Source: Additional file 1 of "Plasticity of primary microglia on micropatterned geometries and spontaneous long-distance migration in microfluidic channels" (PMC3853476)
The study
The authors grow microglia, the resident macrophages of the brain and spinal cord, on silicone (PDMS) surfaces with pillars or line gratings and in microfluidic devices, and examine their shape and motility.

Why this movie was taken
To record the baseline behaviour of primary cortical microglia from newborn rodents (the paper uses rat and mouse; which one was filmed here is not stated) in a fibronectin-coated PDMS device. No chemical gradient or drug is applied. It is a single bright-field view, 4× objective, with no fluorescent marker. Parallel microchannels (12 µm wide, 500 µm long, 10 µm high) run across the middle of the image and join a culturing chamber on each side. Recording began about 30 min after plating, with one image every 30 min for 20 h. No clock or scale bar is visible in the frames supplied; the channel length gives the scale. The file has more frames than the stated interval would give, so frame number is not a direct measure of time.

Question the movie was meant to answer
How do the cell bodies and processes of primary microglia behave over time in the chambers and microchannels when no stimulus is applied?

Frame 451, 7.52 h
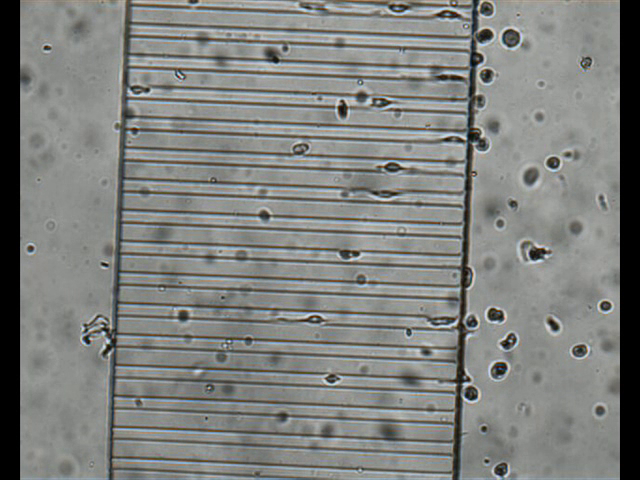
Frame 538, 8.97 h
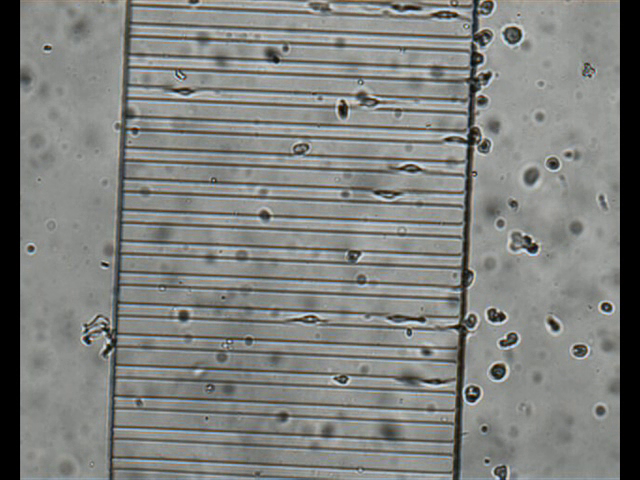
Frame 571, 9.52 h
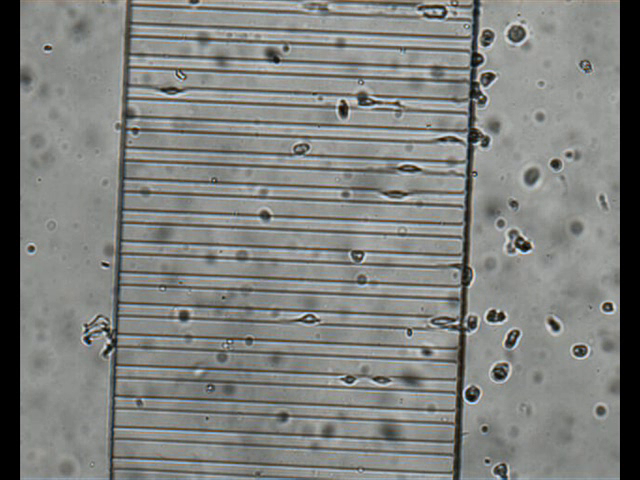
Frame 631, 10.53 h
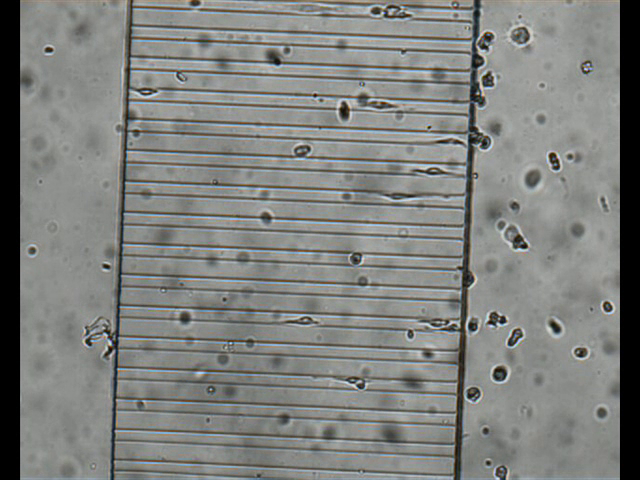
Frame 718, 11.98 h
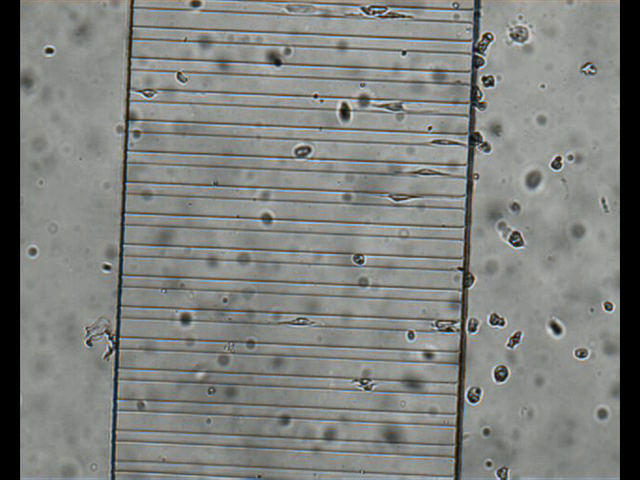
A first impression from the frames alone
Several separate microglia stop or reverse inward travel at about 8-10 h. Seen: most channel cells move inward until about 7.5 h. The leader then turns back (about 8-8.6 h), the spindle rounds and parks (8.57 h), and the upper mid-row cell starts back toward the loading side (8.57 h). The lower mid-row cell and the leader's follower drift the same way later. By my rough reading, the follower and the upper mid-row cell each recover roughly 90 µm by about 15-16 h. The leader of the lower two-cell channel keeps its direction but slows after about 8 h. Inference: a shared change over time (medium conditioning, substrate remodelling, a signal from the crowded wall, cells settling into culture) could act on cells that otherwise set their own polarity. Against this, late entrants and the topmost pair still move inward, so it may be chance among few cells.

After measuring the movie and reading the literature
Microglia lose inward drive, without reversing together
In one movie, microglia that had crawled into narrow channels stopped making inward progress at about 7 hours on average, but individual cells stopped or turned back at times scattered from about 4.5 to beyond 10 hours, and why they did so was not tested.

The first reader proposed that several microglia stop or reverse together at about 8-10 h. The tests that would show a cause (replicate devices, medium exchange, loading on both sides) do not exist here. The common reversal itself fails: 3 of 10 tracked cells have their deepest point in 8-10 h, against 1.4 expected (P=0.15).

Most single events are real. The recording is 40 images, each repeated about 30 times, and I tracked cells in registered channel strips. The crossing cell turns back at 7.5 h, the spindle parks then, and the follower loses 93 µm between 9 and 15.5 h. But the upper mid-row cell turned at 6.5 h and an unlisted lowest-row cell at 4.5 h. The crossing cell turned at the far exit, turned again and left. One late entrant went inward at about 67 µm/h in the supposed window and came back only on meeting another cell.

Something shared does remain. Pooled inward velocity drops at 6-7.5 h (0 of 1000 shuffles as large), and 7 of 10 cells have their own significant change point, at 4.5-10 h. In the open chamber, changing tiles fall from 35% to 22%, with the best step at 7.0 h. Change points gather more closely than age since entry predicts (p=0.007-0.018), though that test was chosen after seeing the tracks.

Two checks went against my simpler account. Channel speed is not clearly lower at 7.5-10 h (8 of 9 cells, p=0.098; 6 of 9, p=0.20 without seeds); the significant slowing is after 12.5 h (8 of 8 cells, or 7 of 8 without seeds) and survives matching the focus. And simulated cells entering from one side match the drop in net inward movement in only 0.7-6% of runs. A backward pull is also weak: 7 of 9 cells drift outward without the late entrant, p=0.13.

I therefore see loss of inward bias at scattered times, quieting of the chamber and later slowing. The cause is untested: settling after plating, a waning response to confinement and ageing culture conditions cannot be separated.

The paper already reports these stops and reversals between 5.5 and 11.5 h, marking the same cells in Figure 7. Figure 8 pools speed over 20 h, and Figures 4-6 have no time course. The nearest other work shows persistent macrophage movement after entering confinement. Only the time course is left as new, from one movie.

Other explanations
1. A shared clock-time change at about 6-8 h acting on chamber and channels. For: change-point clustering (p=0.007-0.018), chamber step at 7.0 h, one-sided entry null mostly exceeded. Against: turns from 4.5 h to after 10 h; late entrant unaffected (1 of 1); no fall in channel speed at 7.5-10 h in the seed-free check (6 of 9 lower, p=0.20); the chamber fall is graded. Probability 0.3.

2. A signal drawing cells back to the loading side. For: 7 of 9 cells move outward on average at 7.5-10 h without the late entrant (mean -4.5 µm/h, p=0.13). Against: not significant; the bias is +0.7 µm/h in the next 2.5 h (5 of 9 negative); the leader resumes inward travel; the lower two-cell leader does not reverse. Probability 0.1.

3. Waning of an entry-into-confinement response with age since entry. For: the age-exponential fits slightly better than the clock step (SSE 135,067 against 136,293); the late entrant is fast. Against: ages at change run from 1.5 to 6.5 h; unconfined chamber cells quieten too. Probability 0.2 as contributor, overlapping the others.

4. Drift, focus or repeats. Disturbances at 10 and 18.5 h come after the change in bias; fixed debris is stable. They lower visibility after 11 h, but blurring early images to match leaves the late slowing. Probability below 0.05.

5. Contact repulsion: clear for one cell (late entrant). Probability 0.05 as sole cause.

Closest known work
PMC3853476 (opened): the source and nearest. Same cells, same stops and reversals in 5.5-11.5 h. Left as new: only the time course (bias lost at about 7 h on average, chamber quieting, late slowing), from one movie.

PMC12264731 (opened, passages): macrophages keep moving persistently away from their origin for hours after entering 2D confinement, more robustly with fibronectin. Same: one-sided entry without a gradient. Differs: under agarose; no later loss of bias in the passages read.

PMC3773336 (opened, passages): neural crest cells on 1D lines repolarise after head-on contact. Bears on one cell here.

PMC6412509 (opened, passages): myoblasts cross PDMS channels without a gradient, 30 min to 6 h. No common turning in the passages read.

PMC10695941 (not opened, search abstract): model of contact inhibition in 1D channels.

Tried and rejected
Synchronous 8-10 h reversal: 3 of 10 against 1.4 expected, P=0.15. Net outward pull: 7 of 9, p=0.13. My own earlier reading that a speed loss explains the 7 h change: not supported, since channel speed at 7.5-10 h is not significantly lower (p=0.098 seeded, p=0.20 seed-free); the significant fall is after 12.5 h. My reading that one-sided entry explains the inward phase: only partly, since the drop is matched in 0.7, 1.7, 4 and 6.3% of runs at persistence 0.5-0.8. Leader dominance: removing any one cell keeps a step at 4.5-7.5 h. Focus as cause of late slowing: early blur does not remove it. Clock time against age: not settled. Two cells with weak change points (p=0.82, 0.83) and one at p=0.26 stay in the counts. Possible division in the leader's channel at 4-4.5 h: overlap not excluded, not pursued. Searches found no report of a post-plating motility decline in microglia, which is weak evidence of absence.

